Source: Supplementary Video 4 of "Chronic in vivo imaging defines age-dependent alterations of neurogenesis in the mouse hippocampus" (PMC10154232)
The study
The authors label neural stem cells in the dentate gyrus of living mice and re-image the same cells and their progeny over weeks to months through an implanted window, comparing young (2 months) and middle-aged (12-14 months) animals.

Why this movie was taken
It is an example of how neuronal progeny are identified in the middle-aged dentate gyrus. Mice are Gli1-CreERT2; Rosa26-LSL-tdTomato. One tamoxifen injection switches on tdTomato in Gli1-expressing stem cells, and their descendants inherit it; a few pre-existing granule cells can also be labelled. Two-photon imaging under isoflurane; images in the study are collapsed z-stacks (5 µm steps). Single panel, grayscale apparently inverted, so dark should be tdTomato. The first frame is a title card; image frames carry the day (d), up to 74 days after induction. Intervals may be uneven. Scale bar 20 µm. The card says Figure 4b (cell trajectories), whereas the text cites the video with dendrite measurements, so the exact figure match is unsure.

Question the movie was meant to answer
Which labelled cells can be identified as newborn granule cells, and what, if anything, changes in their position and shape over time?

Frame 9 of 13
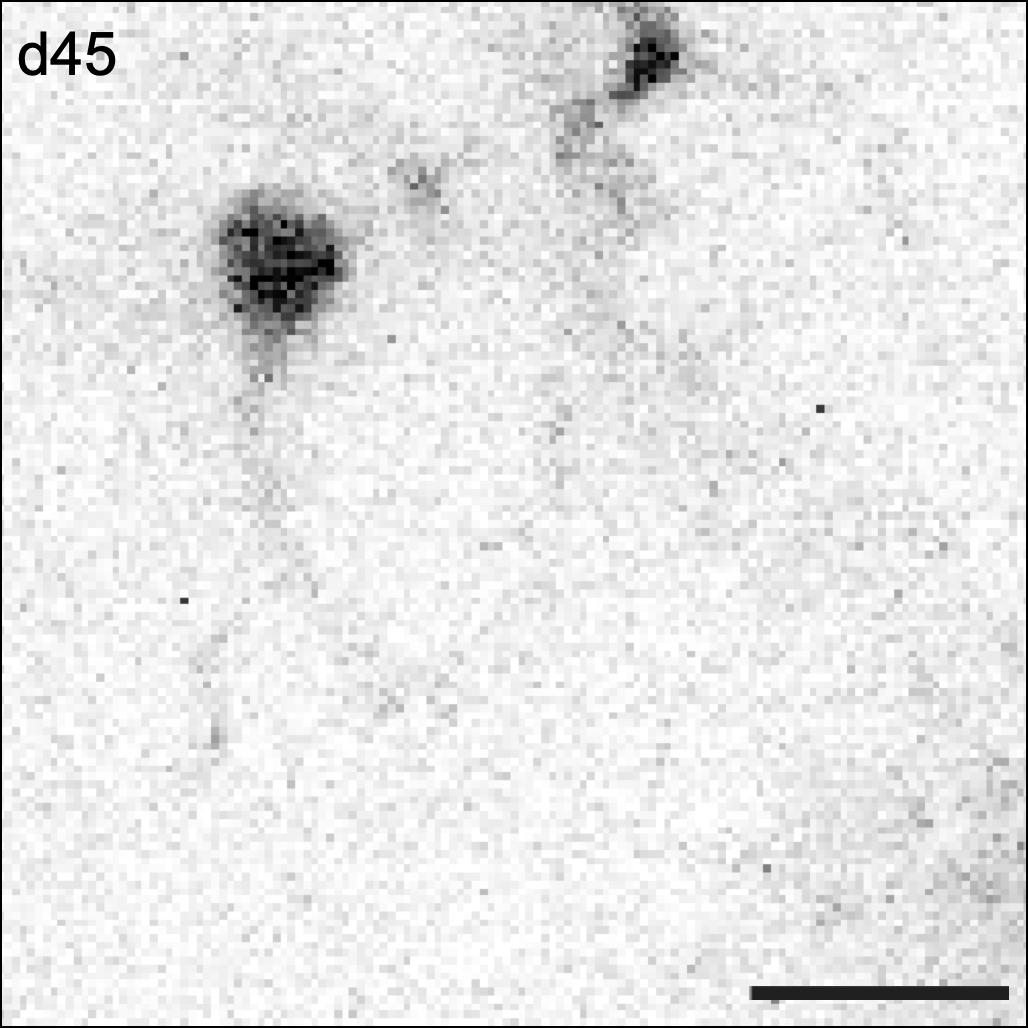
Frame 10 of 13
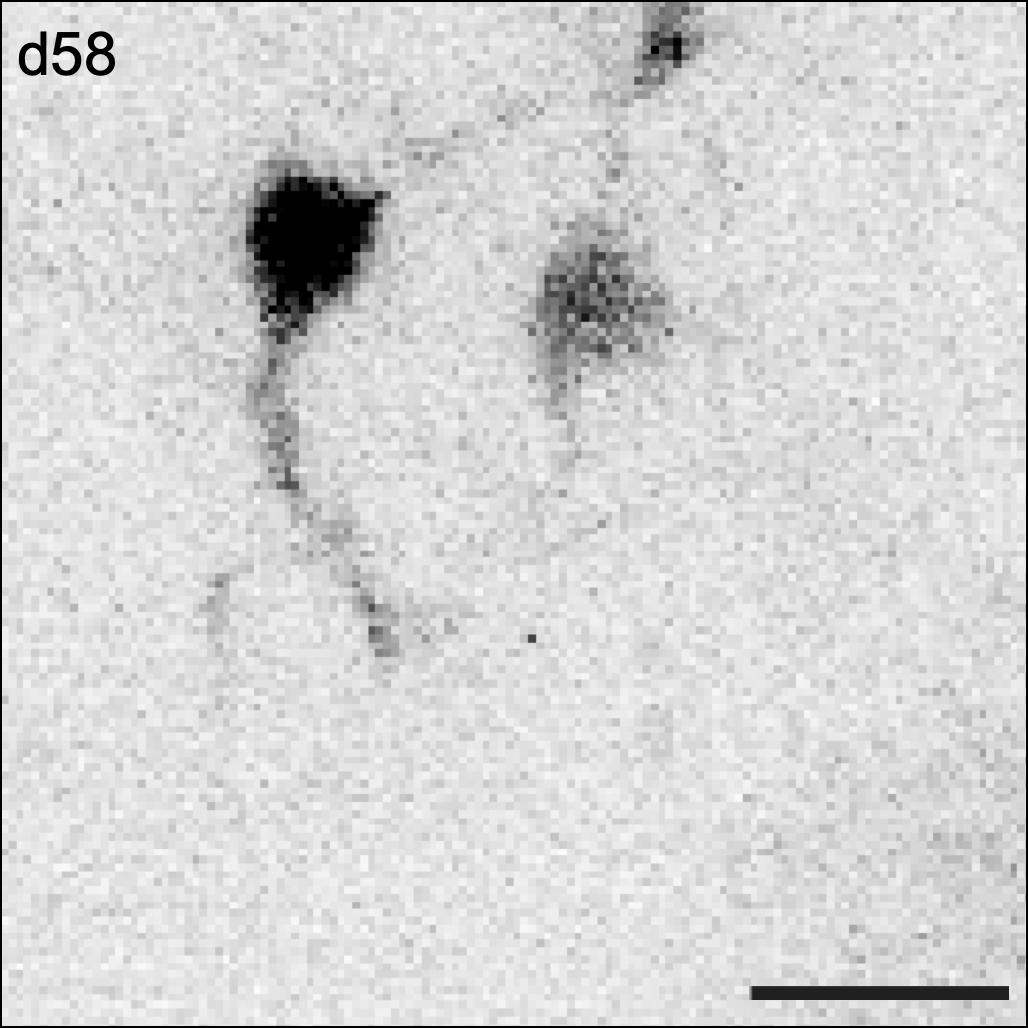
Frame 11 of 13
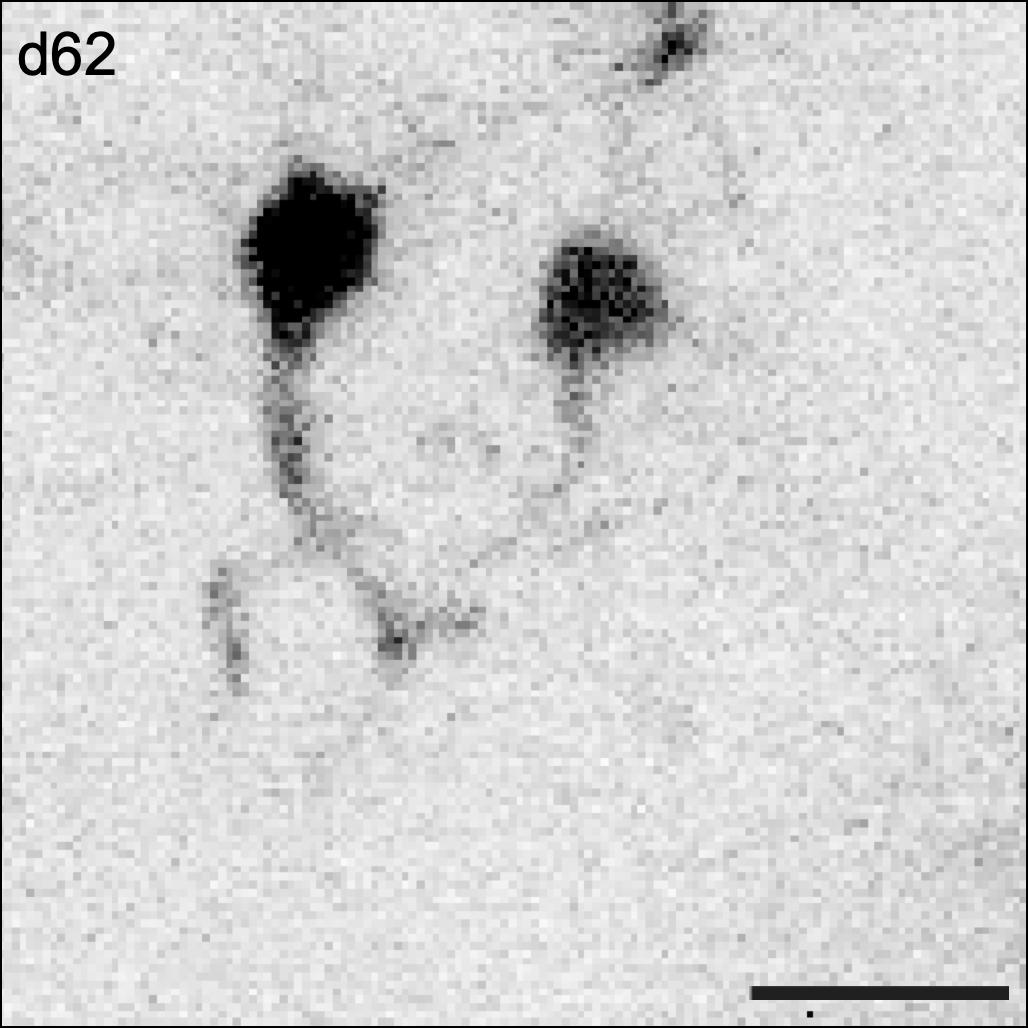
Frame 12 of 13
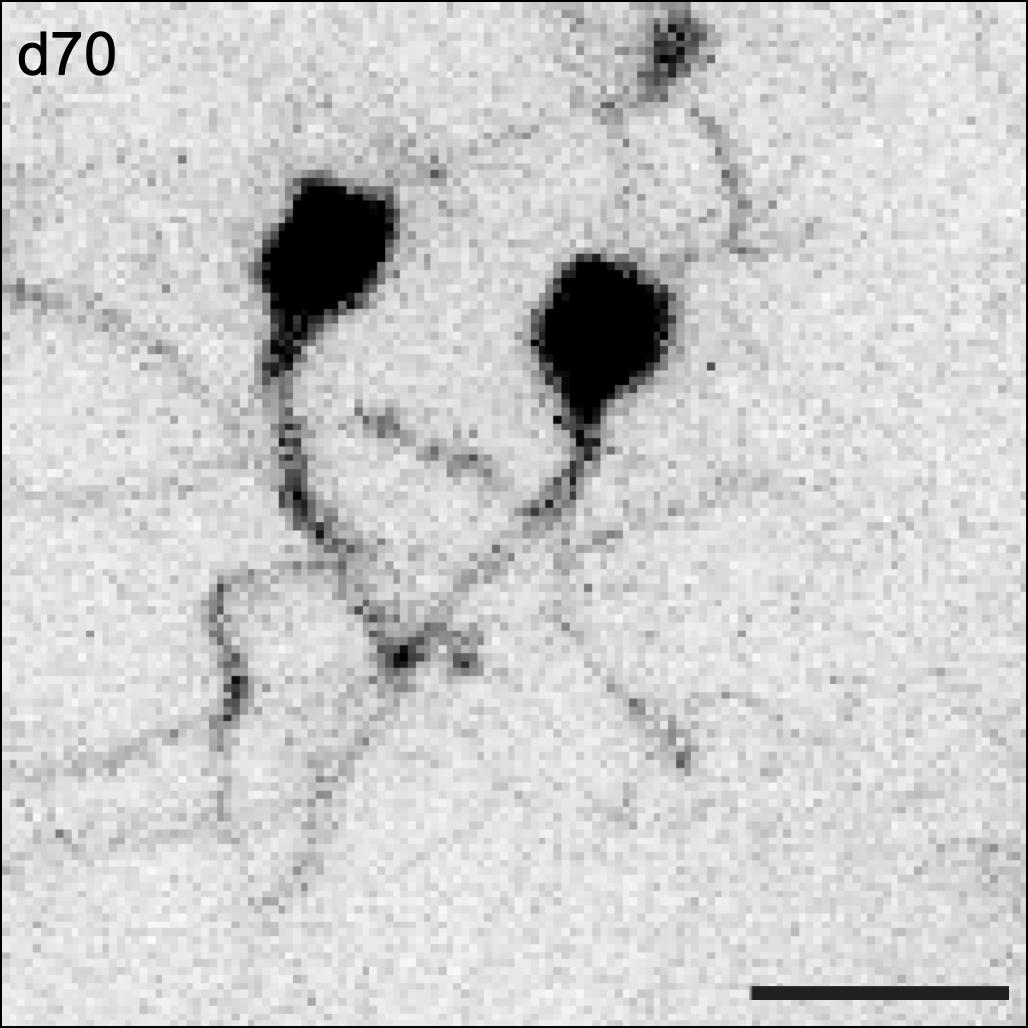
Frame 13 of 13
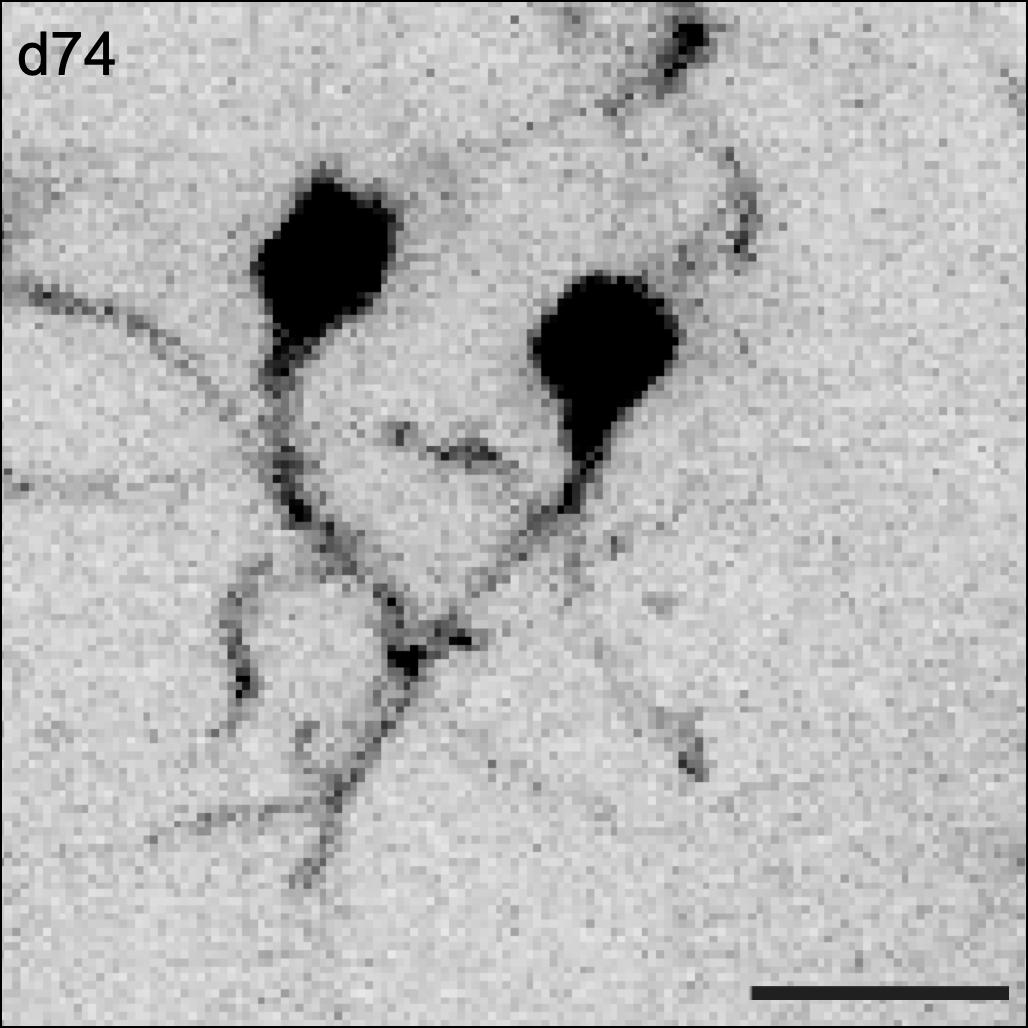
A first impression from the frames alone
The second soma may shift 2-4 µm along its dendrite axis while the first stays put. Seen: between days 58-62 and days 70-74 the second soma lies progressively lower relative to both the first soma and the neighbour, by roughly 2-4 µm, whereas the first keeps its offset from the neighbour. The second soma's upper edge also moves down, although stronger filling should push that edge outward. The notes measured soma-to-soma distance, which hardly changes because this shift is nearly perpendicular to the line joining the cells. Known: newborn granule cells make short radial moves into the granule layer. Inference: late somal translocation into the dendrite base during maturation. Measurements are by eye, and saturation changes the apparent outline.

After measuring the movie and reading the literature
A new neuron's body creeps along its dendrite
In one middle-aged mouse, one of eleven neuron-like cells tested moved its cell body about 2 micrometres towards its own dendrite over roughly a week; the move is small, seen only in flattened images, and of a kind already described in cultured brain slices.

Two labelled granule cells lie side by side in the last frames. The reader thought the second soma (B) slides 2-4 µm along its dendrite while the first (A) stays put. What cannot be tested comes first: the images are collapsed stacks with 5 µm steps, so true 3D movement is unproven; there is one animal; and B's age is unknown.

In the main movie B moves down relative to A between d62 and d74 by 2.0-2.9 µm, but over d58-74 only by 0.6-2.0 µm, because A also moves early on. B's upper edge goes down, whereas simulated clipping pushes it up and moves the centroid at most 0.6 µm, so saturation is not the cause. References within the crop disagree by about 1 µm, and A is not fixed.

Supplementary Video 3 is the same field on most days, a re-measurement and not a replicate. I tracked 21 somata and registered each day to the others. B held still from d58 to d66 and then advanced, for an early-to-late shift of 2.4 µm, or 2.6 with only its seven nearest neighbours as reference. Projected on each cell's own dendrite axis, drawn by eye, B moves +2.4 µm; 10 other cells average +0.36, and none reaches 1.5 (largest 1.44; 1.70 with local registration). B's soma-to-kink distance shortened by nearly 2 µm.

Several measurements pull the other way. B's area grows 1.66-fold on the same days; yet four cells with similar growth shift only -0.7 to +0.8 µm. Other cells equal or exceed B in total vector in quadratic and inscribed-circle fits, mainly sideways. The upper-edge change relative to A is only about 1 µm. A depth-dependent tilt stays open.

So the shift is seen in 1 of 11 tested cells; cause and mechanism are untested, and no general rule for newborn neurons follows. 'Late' is inference: B is not evident in the d45 frame and faint at d57, which may mean youth or weak signal. If young, a small move fits the migration period the authors plot. They do not track B or report the shift. Slice-culture imaging already describes a newborn granule cell soma moving along its primary dendrite to the first branch point; fixed adult tissue shows no age-position relation.

My judgement: a small genuine soma advance is likeliest (55%), a single in vivo case of a known behaviour and of low interest. Finer z-sampling with unsaturated 3D centroids in many birth-dated cells would decide.

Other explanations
1) Asymmetric growth or filling of the dendrite base, without whole-soma movement. For: area up 1.66-fold in the same days, teardrop outline, positive mean axis shift in controls (+0.4 to +0.5), back edge change only about 1 µm. Against: four similarly growing cells show -0.7 to +0.8 µm, inscribed-circle centre still moves about 2 µm. Probability 0.22; likely a partial contributor.
2) Tilt, parallax or local distortion in projected stacks. For: controls move up to 2 µm or more in some fits, A drifts, d73 is distorted. Against: trend steady over sessions, survives affine, quadratic and local registration, and B's kink stays with A on most days. A depth-dependent tilt cannot be excluded. Probability 0.2.
3) Display saturation alone: rejected by gain simulation; under 0.03.
4) Push by unlabelled neighbours or tissue: untestable.

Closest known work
PMC5335612 (opened; text and legend read, figure not viewed): time-lapse of postnatally born granule cells in slice culture; its Fig. 7a case is described as gradual translocation of the soma along the primary dendrite to the first branch point at 8-10 days. Same: newborn granule cell soma advancing along its own primary dendrite. Differs: culture, early postnatal cells. Left as new: only a single, about 2 µm instance in a living middle-aged mouse. PMC4534292 (opened): fixed adult mice, no relation of soma position to age 7-77 days; speaks mildly against late movement but would hardly resolve 2 µm. PMC10154232 (source, opened). Other hits seen only as abstract openings.

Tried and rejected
Neighbour as sole reference (cut by the crop). Saturation alone (gain simulation). Linear, quadratic and local drift do not remove the shift. Growth alone as predictor (similarly growing cells do not shift equally). A general behaviour of maturing cells: rejected, 0 of 10 others. Top-edge measure against A: only about 1 µm and noisy, weak support. Ranking by total vector: not unique in quadratic or inscribed-circle fits. Depth tilt: not testable.

